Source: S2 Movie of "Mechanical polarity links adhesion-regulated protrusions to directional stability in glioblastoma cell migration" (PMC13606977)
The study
The authors film cells of the patient-derived human glioblastoma line GDC40, cultured without serum on a flat surface coated with either fibronectin or laminin. They measure how the cell body moves and what its protrusions do, and compare this with a mathematical model of migration.

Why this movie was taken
It is the example of real cells on laminin; a companion movie shows fibronectin. The coating (2 µg/cm²) was spatially uniform. The image is label-free phase contrast in grey, one panel, with no fluorescent marker, taken with a 20x objective in an IncuCyte ZOOM incubator microscope at 37 °C. Images were acquired every 2 min for 48 h; this file has 240 frames, but the paper does not state which part of the recording it covers, and no clock is printed. The box at lower left carries a 100 µm scale bar. More than one cell can be in view, and the paper does not say which was measured.

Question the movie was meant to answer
How do GDC40 cells move on laminin, in speed and direction, and how do the number, length and lifetime of their protrusions behave?

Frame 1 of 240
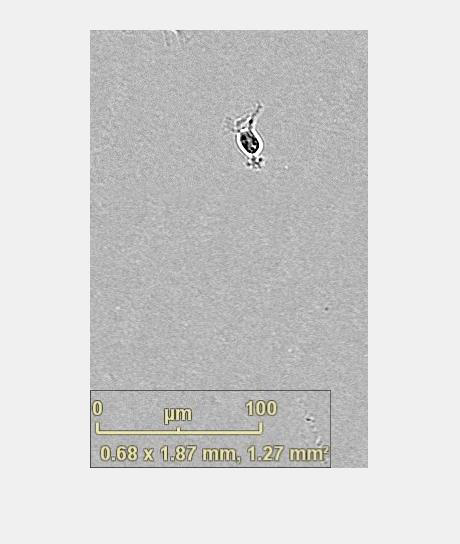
A glioblastoma cell migrates alone by extending actin-driven protrusions, gripping laminin through integrins (in a related childhood glioma, knocking down laminin-associated integrins impeded infiltration, PMC11070088), and pulling its body forward, probably with myosin, while older attachments release. Myosin's share is uncertain here: in CHO cells using the laminin receptor α6β1, myosin II mattered much less than on fibronectin (PMC3391238). The protrusions compete: one that holds and bears tension can set the direction, while those that lose adhesion retract. Because the laminin is uniform, nothing in the coating tells the cell where to go, so any persistence or turning should come largely from this internal competition. The experiment asks how fast and how straight the body moves, and how many protrusions the cell keeps, how long they grow and how long they last.

The main cell is already attached and polarised, but not widely spread. Its compact body, about 12 by 17 µm, has a strong phase halo, so it is still thick. At one end it carries a forked, fan-like extension: a slender arm reaching about 15 µm and a shorter, frayed branch, probably rival leading protrusions joined by thin lamella. The opposite pole bears a knobbly cluster about 10 µm across, perhaps a retracting tail or blebs. That suggests the forked end leads, but one frame cannot show direction. The nearby substrate is empty, with only a possible neighbour's processes entering at the far edge, so contact guidance is unlikely for now.

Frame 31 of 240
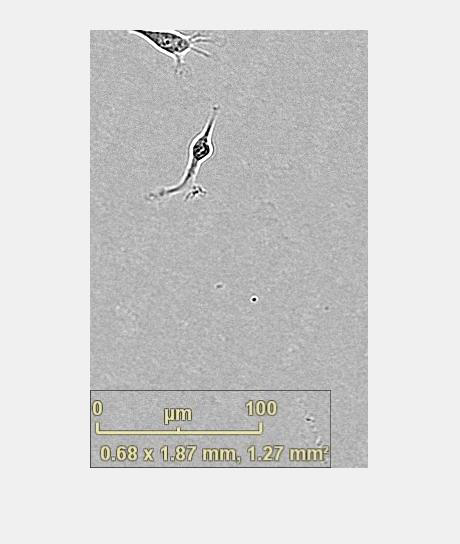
The glioblastoma cell has reversed: the forked end named earlier as the likely front is now the tail, and the once knobbly pole is the front. Its body first crept about 15 µm toward the fork while new arms grew from the opposite pole, giving four arms pulling in different directions. One fork arm then met the incoming neighbour's processes, so the cell is no longer free of external cues.

While that contact lasted, the body elongated but moved slowly. The side arm thinned and the rival lower arms gave way to one main axis. Once the contact broke, the body jumped about 20 µm away within five frames, roughly 10 min if no frames were skipped. This suggests stored myosin tension was released as the rear attachments failed, while the front grip held. Contact repulsion may have contributed, but one encounter cannot show it. The cell now has a short tapered tail and a front process about 40 µm long, already branching, so competition resumes there.

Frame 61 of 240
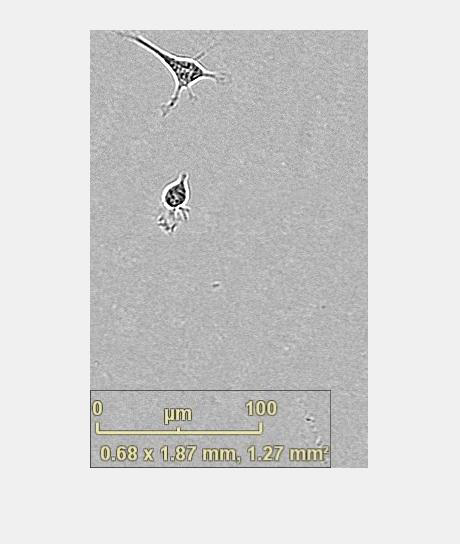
The glioblastoma cell moves in bursts, stalling when several arms hold at once and advancing when they let go. At first the front process kept its grip: the tail shortened to a stub and the body advanced about 20 µm over ten frames (about 20 min if none were skipped).

The front then split into a fork, while a side arm and an upper arm grew from the rear. With opposing arms anchored, the body flattened and barely moved, as expected if their pulls roughly cancel. The side arm reached nearly 50 µm yet did not steer the cell, so length alone does not decide the winner.

The whole set then failed in turn. One fork branch folded in, leaving a single front arm that became a smooth spike and shrank to nothing by frame 60, so the cell lost its old front. The side arm collapsed over frames 55–58, and the upper arm shortened last. Meanwhile a frayed tuft of small protrusions sprouted where the side arm joined the body, and the rounded body moved about 8 µm in five frames toward it. Long arms therefore came and went within tens of minutes, probably through adhesion failure and actomyosin contraction. The neighbour advanced about 20 µm behind several short arms, trailing a long tail; no new contact is visible.

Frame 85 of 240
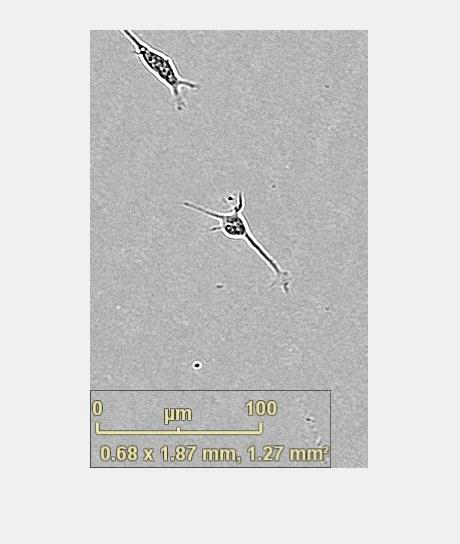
The glioblastoma cell turns by about a right angle and chooses a new front. The frayed tuft it had been approaching collapsed to a stub within four frames and became a short tail, while a side tuft grew into new arms. With up to four arms out, the body slowed to about 3 µm in four frames.

One arm then won, growing beyond 40 µm behind a fan-like, growth-cone-like tip, while its rivals shrank. The body next advanced about 13 µm in four frames, and net travel was roughly 40 µm over the interval (48 min if no frames were skipped). The tip of the rear arm stayed put as the body left, so this arm lengthened as an anchored tail. This long arm did steer, unlike the earlier one, probably because its tip gripped under tension.

The neighbour slid back about 30 µm along its long tail, perhaps as its front grip weakened, then partly recovered. It retreated without visible contact, so repulsion is not needed to explain reversals.

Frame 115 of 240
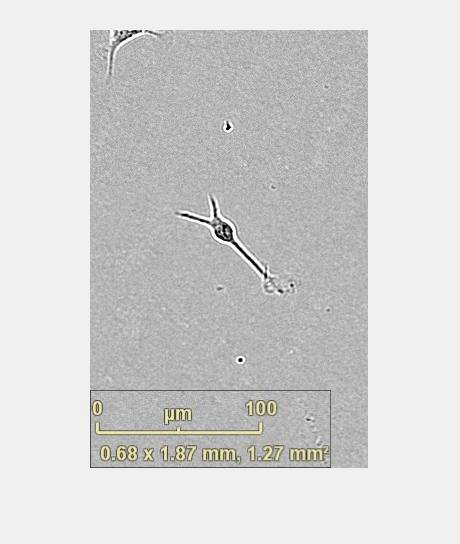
The glioblastoma cell loses its new direction and stalls in a three-way tug-of-war. Within five frames (about 10 min if none were skipped) its rear and side arms collapsed to a tuft. Yet freeing the rear moved the body only about 5 µm forward, and the leading arm's fan vanished. Without a spreading tip this arm probably held as a mere anchor, so its win was brief.

Two fan-tipped arms then regrew from the tuft and the body crept about 11 µm toward them over ten frames, stretching the old front into a tail. That tail regained a small fan and reached about 70 µm, while the rivals grew to roughly 45 and 35 µm. With all three pulling, the body barely moved.

All three then shortened together within five frames, which could mean a cell-wide rise in contractility or a shared loss of grip; net travel stayed under 10 µm. The old front did more than retract: at frame 111 a fan-like branch sprouted from the side of its shaft, about two thirds of the way out, and only afterwards did the smooth segment beyond it shrink away. The arm therefore now ends in a freshly protruding, frayed tuft pointing a new way. The neighbour has withdrawn until only part of its body and an arm remain in view, without contact.

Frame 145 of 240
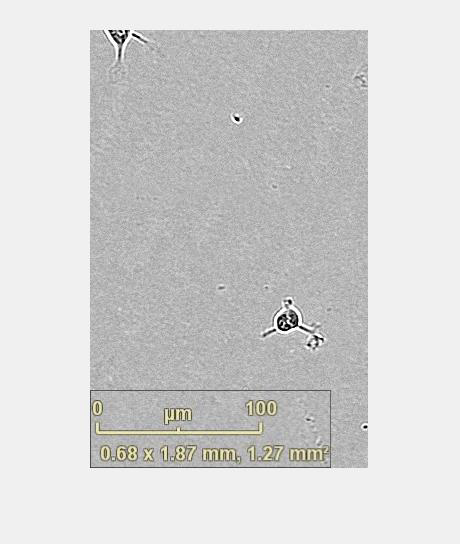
The glioblastoma cell breaks the tug-of-war and makes its longest run so far, about 67 µm net in 30 frames (1 h if none were skipped). Both rear arms vanished within five frames, leaving a smooth, rounded rear, while the front held. The body then travelled about 47 µm in 15 frames. The branch that had sprouted from the old front's shaft grew into a sideways-bent arm whose tip advanced until about frame 124, so the front probably both gripped and extended while myosin drew the body forward.

By frame 130 that arm had shortened to about 15 µm and fine protrusions sprouted from the body's flank. The path bent toward them and speed fell by about half. The cell now has three short, spread arms, so polarity has weakened and competition resumes. Short arms still carry the body, which suggests grip and asymmetry matter more than length.

The neighbour's body came back further into view, still without contact.

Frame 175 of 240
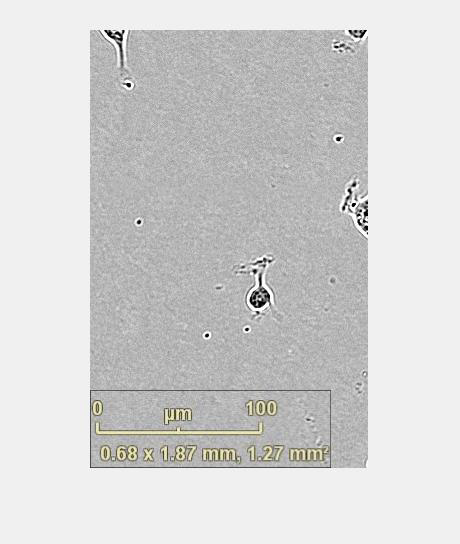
The glioblastoma cell resolves a two-sided tug-of-war by losing the longer arm, then turns toward the shorter, broader front. The side arm vanished within five frames, and two opposed arms took over: one grew to about 35 µm, while the other stayed shorter but spread a frayed, branching fan. The body moved only about 5 µm in 15 frames (30 min if none were skipped), as expected if the pulls nearly balanced.

Both arms then lost their fans. By frame 158 the shorter arm was itself a smooth spike, but a fresh frayed tuft had sprouted beside its base; by frame 160 the long arm was a bare, straight spike with nothing to replace its tip. Within five more frames the long arm collapsed to a stub and the body moved about 14 µm toward the tuft, probably because the long arm's adhesions failed under tension. This supports the idea that active, spreading protrusion matters more than length.

The body moved another 13 µm, then slowed as the front reorganised from several protrusions into one stalk with a crosswise, 25 µm frayed tip. Net travel was only about 22 µm. Other cells appear at the edges, but none touches it.

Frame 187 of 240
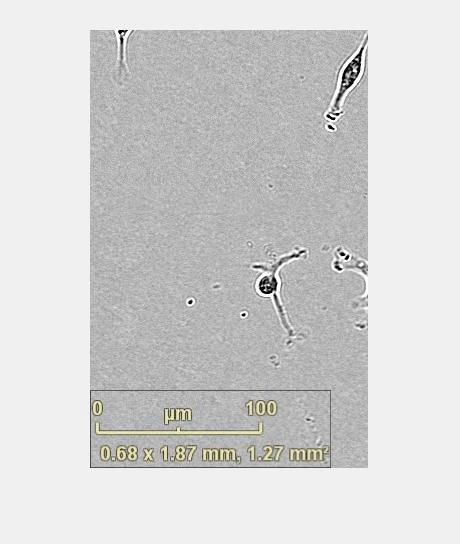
The glioblastoma cell falls back into a tug-of-war, this time partly within its own front. The crosswise tip noted earlier splits into two arms pulling in nearly opposite directions from one stalk, so much of their pull should cancel sideways. Meanwhile a faint rear process grows to nearly 30 µm. Its tip advances about 13 µm away from the body and frays, so it is a real protrusion rather than a stretched tail. With three arms out, the body moves only about 9 µm in 12 frames (24 min if none were skipped).

One front arm loses its frayed tip, becomes a smooth spike about 23 µm long, then shortens by about half within two frames. The body shifts slightly toward its surviving rival, which kept a frayed tip. This repeats the earlier spike-then-collapse sequence, again suggesting that grip depends on active tip protrusion.

A spindle-shaped neighbour advances into view, and another cell's arms come within about 20 µm, but nothing touches, so contact explains none of this.

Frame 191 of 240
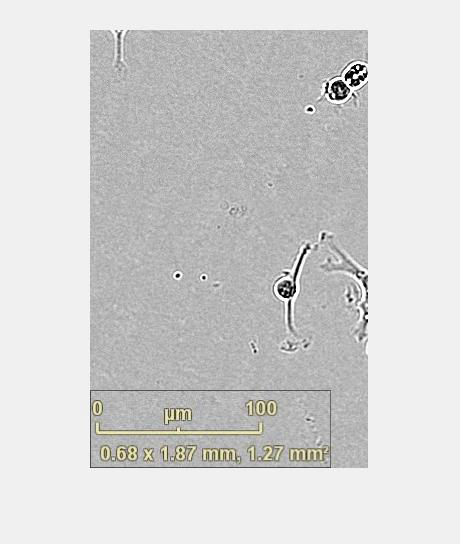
The glioblastoma cell completes the spike's collapse and settles between two opposed arms. The losing arm is a nub within two frames, as the loss of its frayed tip had suggested. The body then moves toward neither rival but sideways, away from the lost arm: about 11 µm in four frames (8 min if none were skipped), at a steady pace. As it goes, the two remaining arms, each about 30 to 35 µm, swing nearly into line. This fits tensed cables anchored at their tips: without the third pull, the body probably moves along their resultant until they oppose each other. The rear arm's tip spreads into a crosswise fan about 18 µm wide.

The large neighbour extends an arm to within a few µm of the other tip, so contact is possible and external cues can no longer be excluded.

The spindle cell rounds up as a second body, joined by a thin strand, closes behind it; a sibling or a follower would both fit.

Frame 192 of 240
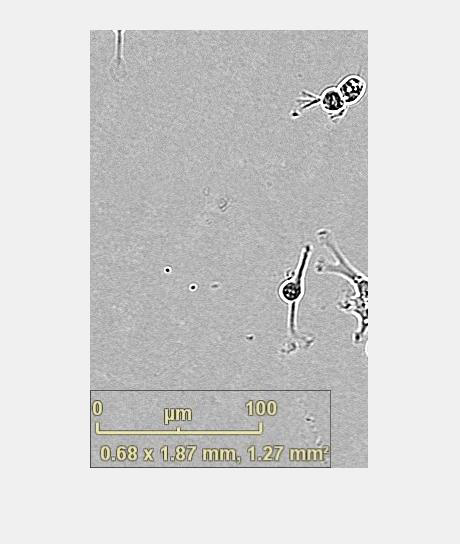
The glioblastoma cell keeps moving sideways toward the line between its two arm tips, about 3 to 4 µm in this one frame, close to its previous pace. Both anchor points barely move, which supports the earlier picture of tensed cables drawing the body along their resultant.

The two arms now differ. The arm facing the large neighbour loses its frayed tip and ends as a blunt rod, without shortening, while the opposite arm keeps its crosswise fan. Earlier arms lost their frayed tips before collapsing, so this one may fail next. The tip loss opens the near-contact to roughly 9 µm, so brief touch followed by local withdrawal is possible, but the arm could equally have stalled by itself.

The two rounded neighbours, now pressed together, shift 7 to 9 µm as a unit, with thin processes fanning out ahead. That shows mechanical coupling, but still cannot distinguish siblings from a follower.

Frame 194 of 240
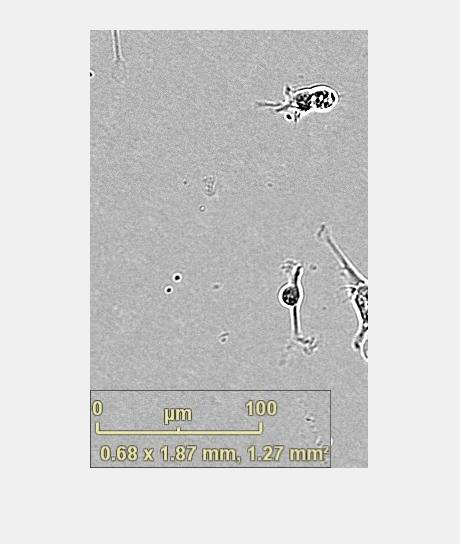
The glioblastoma cell loses part of the arm facing the large neighbour, but the arm does not collapse completely. It shortens from about 28 to 18 µm and swings away from the neighbour. At frame 193 fine protrusions rise beside it, from the part of the body where the lost spike had stood, and by frame 194 a frayed tuft lies against the far side of the shortened rod. The tuft may therefore be a new protrusion growing up alongside, rather than the old tip recovering; either way fresh actin protrusion probably restores grip on that side.

The body's sideways drift stops and it shifts only about 3 µm toward the opposite arm, which stays anchored while its fan splits into two branches, one thick and frayed and one faint and about 15 µm long. Pulls still appear nearly balanced.

The neighbour's nearest branch thins to a spike, then disappears, while its other arm stays. Withdrawal on both sides would fit contact repulsion, but each could also be ordinary arm turnover, and a touch was never resolved.

The paired bodies advance about 16 µm in two frames behind a long, renewed leading process. The leading body loses its round outline while the rear one stays compact, suggesting that the front one is respreading and pulling; their relationship remains unclear.

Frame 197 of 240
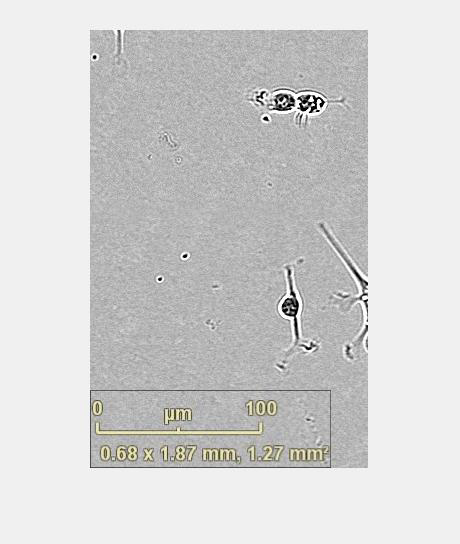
The glioblastoma cell tips its two-arm tug-of-war toward the arm with the broader front. Its body glides steadily about 7 µm that way in three frames (6 min if none were skipped). The leading fork becomes better defined: its faint branch, already about 15 µm long, gains a dense frayed tip by frame 196 while the thicker branch stays frayed, so that front probably both grips and protrudes. The opposite tip hardly moves, so its arm lengthens mainly by being drawn out as a tail, while its small tuft rearranges and thins. Because this tail still holds, the body can advance without rear release, unlike the earlier jumps.

The large neighbour regrows a frayed branch toward the cell while its long arm loses its splayed tip. This weakens contact repulsion as the reason for its earlier withdrawal; a gap remains.

The paired bodies move apart to about 17 µm between centres, and the rear one extends a process the opposite way. Opposed polarity suggests two respreading cells, perhaps siblings, rather than a simple follower, but no division was resolved.

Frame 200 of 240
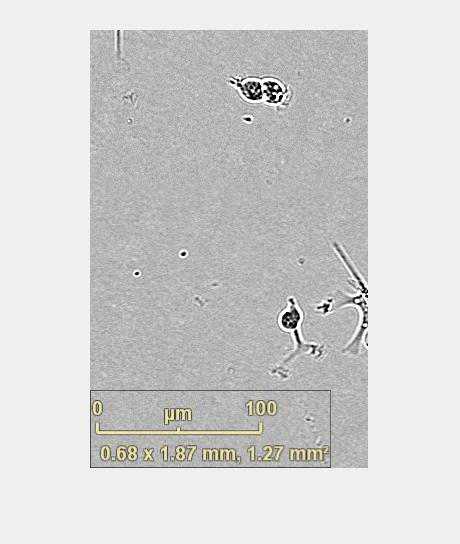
The glioblastoma cell resolves its tug-of-war in favour of the forked front. Its rear arm loses its small tuft and becomes a smooth spike, then shortens from about 20 to 5 µm, with most of the tip's retreat in the last frame. This repeats the spike-then-collapse sequence. The body, however, keeps gliding at about 2.5 µm per frame and does not jump, so the tail was probably bearing little tension by then. Both front branches stay frayed and creep about 4 µm outward while the stalk behind them shortens, as expected if the front grips, extends and reels the body in.

The large neighbour pushes a frayed branch to within about 10 µm of the body while its smooth long arm shortens by about 14 µm. No contact is visible, so repulsion is not needed to explain the collapse.

The paired bodies draw back to about 13 µm apart and travel about 22 µm together as the rear one's opposing process vanishes. Their opposed polarity was therefore brief and is weak evidence for siblings.

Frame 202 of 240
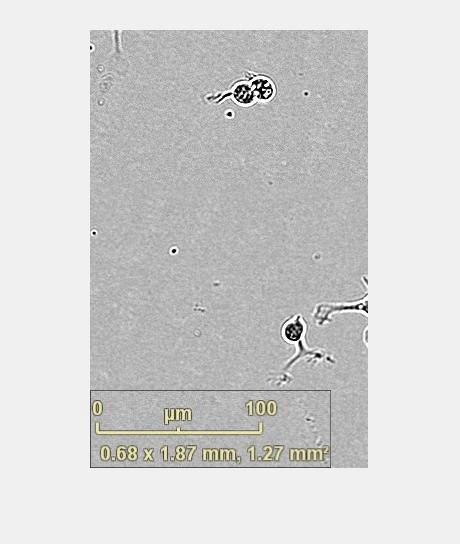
The glioblastoma cell, now without an opposing arm, moves on behind its forked front. Its body advances about 7 to 8 µm in two frames, somewhat faster in the first, while the rear stub shrinks to a nub. This modest gain in speed suggests that the failing tail was only a weak brake. The stalk shortens to about 6 µm as both branches persist. The branch nearer the neighbour extends about 9 µm with spiky side protrusions, the other about 4 µm, so myosin probably reels the body in while actin renews both tips. The next competition lies within the fork.

The large neighbour repeats the spike-then-collapse sequence: its smooth arm tip retreats about 30 µm, mostly in the second frame, while its fan-tipped arm persists within about 10 µm of the cell. Still no contact is clear.

The paired bodies slip back about 5 µm, then advance about 11 µm as their leading process lengthens, fitting a brief loss and recovery of front grip.

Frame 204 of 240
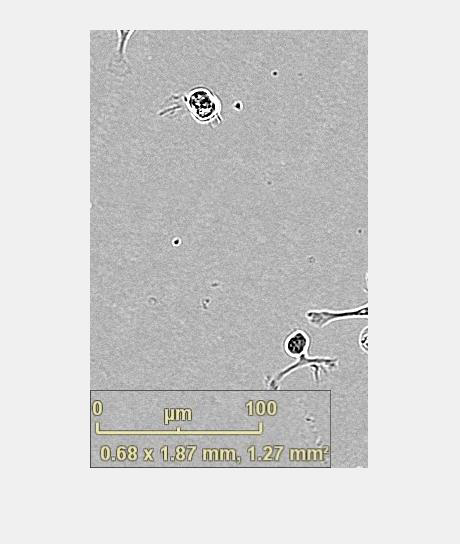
The glioblastoma cell converts its fork into a new two-arm tug-of-war, as the last note anticipated. Its body advances about 8 µm in two frames, but the second step is only about 3 µm as it closes on the fork and the stalk almost disappears. The two branches open from a V into a shallow arc about 40 µm across, so less of their pull points forward; that geometry probably slows the body more than lost grip does. Both tips remain frayed, and the branch nearer the neighbour grows a sideways spray, so neither shows the smooth-spike stage that preceded earlier collapses.

The large neighbour's fan narrows and creeps forward about 4 µm, still without visible contact.

The paired bodies travel about 32 µm in two frames, far faster than the main cell, while closing to about 9 µm apart and pivoting to lie across their path. Their leading process breaks into several fine ones. Weak attachment would allow such rapid swinging, perhaps with passive drift. Their boundary is no longer resolved, which does not establish fusion.

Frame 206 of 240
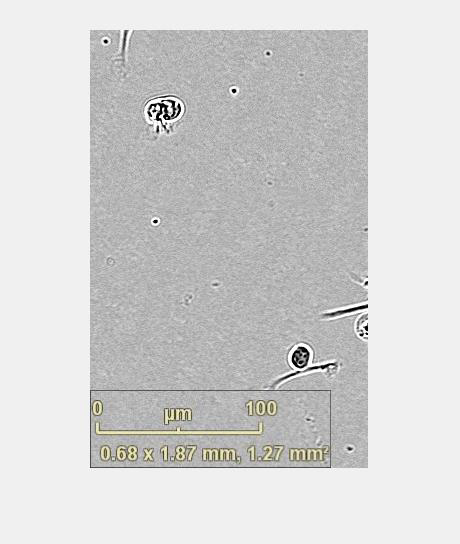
The glioblastoma cell draws its body up to the line between its two anchors. It advances about 8 to 9 µm in two frames, slowing from roughly 5 to 3.5 µm per frame, and now sits directly on a shallow, nearly continuous arc about 40 µm across. With the stalk used up, little of the arms' pull points forward, so the slowdown fits the tensed-cable picture. The arm nearer the large neighbour loses its sideways spray but keeps a small frayed tip. The opposite arm becomes smooth, though its end may lie behind the scale box, so it is not clearly a failing spike.

The large neighbour's fan collapses to a smooth spike and its tip retreats about 8 µm, without visible contact, so further shortening would fit the earlier sequence.

The paired bodies swing into line with their path and travel about 23 µm. Their long leading process gives way to a frayed tuft on one flank, suggesting a turn. Loose particles drift on a different heading, so flow alone is unlikely to explain this speed.

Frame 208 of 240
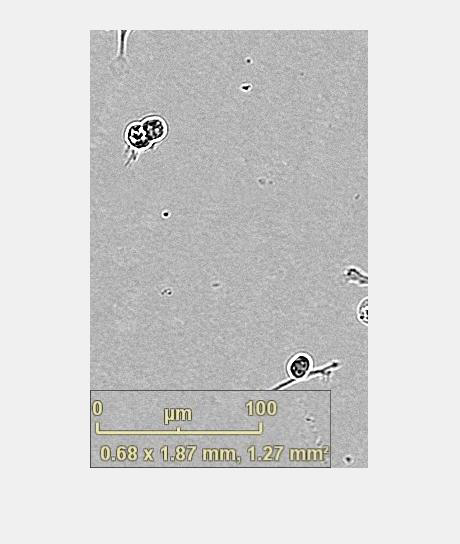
The glioblastoma cell straightens its two-arm cable. Its body moves forward only about 6 µm in two frames, slowing from roughly 3.4 to 2.8 µm per frame, while the arc that bowed behind it becomes an almost straight line through its base. With little bend left, tension along the arms has almost no forward component, so the slowdown fits the cable picture. The arm nearer the large neighbour regrows fine spikes on its forward side, a probable new source of forward pull. The other end is still hidden.

The large neighbour's smooth spike retreats at least 28 µm out of view within one frame, as the earlier sequence predicted. A surviving frayed arm extends further into view, and a rounded body below it, mostly out of view and either the neighbour's own or another cell's, shifts toward that arm, mostly in the following frame by about 7 µm. No contact is visible.

The paired bodies turn and travel about 17 µm behind the flank tuft, supporting it as a new front. A clear cleft between two rounded bodies argues against fusion, but still cannot tell siblings from partners.

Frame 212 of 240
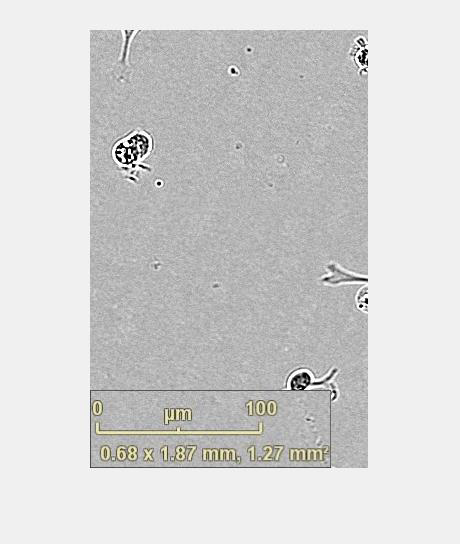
The glioblastoma cell settles onto its own cable line and starts to build a new front. Its body advances about 9 µm in four frames (8 min if none were skipped), with steps falling from about 2 to near 1 µm by frame 211, as expected once straight arms give no forward pull. It then moves about 3 µm in the last frame, when the spikes on the arm facing the large neighbour have become a forward branch about 11 µm long, turning that arm into a Y. This supports those spikes as a source of forward pull, but the opposite arm is no longer visible, and its release or concealment behind the scale box cannot be separated.

The large neighbour extends its surviving arm about 15 µm behind a forked, spreading tip, and the rounded body beside it sits closer to that arm.

The paired cells slow from about 7 to 2–3 µm per frame as their tuft fans out. Their cleft narrows, probably through tighter adhesion; fusion is not shown.

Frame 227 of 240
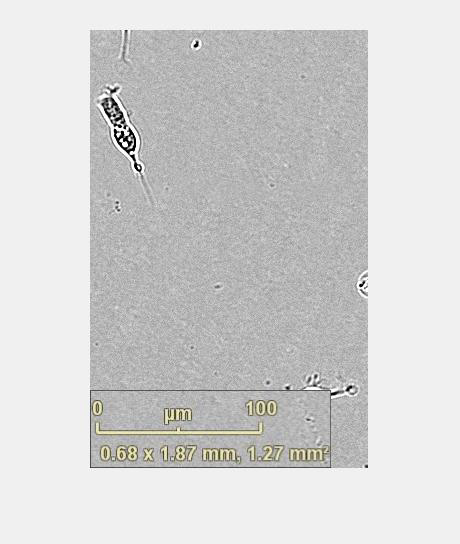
The main glioblastoma cell first resolves its Y-shaped arm: the old tip shortens to a nub by frame 213 and is gone by 214, while the newer forward branch still protrudes past the scale box. The body moves on in that forward direction and is hidden by frame 218, which again suggests that the freshly protruding branch won. Frayed and spiky tips keep appearing beyond the box, so protrusion continues on that side. When the top of its body reappears, it carries fresh short protrusions and an arm ending in a rounded knob, perhaps a retracting tip.

The paired cells reverse. They advance about 12 µm behind the flank tuft by frame 215, then stall as one compact mass with protrusions on several sides. A new tuft wins on roughly the opposite side, and from frame 219 the pair travels about 27 µm in eight frames, stretching into a chain with the smaller, finer-textured body in front. From frame 222 the tail tip barely moves as the tail lengthens to about 30 µm, so it is probably an anchor pulled out under tension. A frayed tail branch disappears by frame 227, leaving a bead at the tail base. The waist between the bodies reappears, again arguing against fusion.

The large neighbour's forked tip becomes a smooth spike by frame 215 and is gone by 217, repeating the spike-then-collapse sequence without visible contact.

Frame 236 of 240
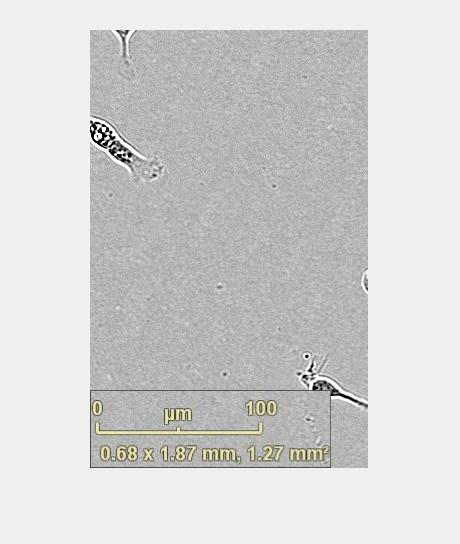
The paired glioblastoma cells reverse again as their leading cell swaps ends. The anchored tail and its basal bead are gone by frame 229, supporting tension on a failing adhesion, but the pair gains only about 5 µm. Short protrusions sprout from the former rear pole by frame 230, but the arm that wins runs along the flank at frame 232. It is frayed by 233 and ends in a thin fan about 15 µm wide by 235. The pair pivots at the same time: the smaller, finer-textured body, in front until frame 231, swings past the larger, coarsely granular one, about 28 µm in five frames, and now lies behind the fan. Loss of rear tension may have freed this side for actin protrusion, and the smaller cell is probably the motile partner; part of the swing is cut off at the edge.

The main cell's knobbed arm was not simply retracting: it regains a frayed tip, then extends out of view as a thick, straight arm at least 22 µm long. Its tip is nearly bare at frames 234–235 while it is still lengthening, so a smooth tip does not always mean collapse. Its body re-emerges, with branching spikes at the opposite pole, so a two-sided tug-of-war probably resumes.

The first neighbour, whose arm has stayed at the field's edge throughout, brings part of its body back into view behind a faint, spreading tip, without contact.

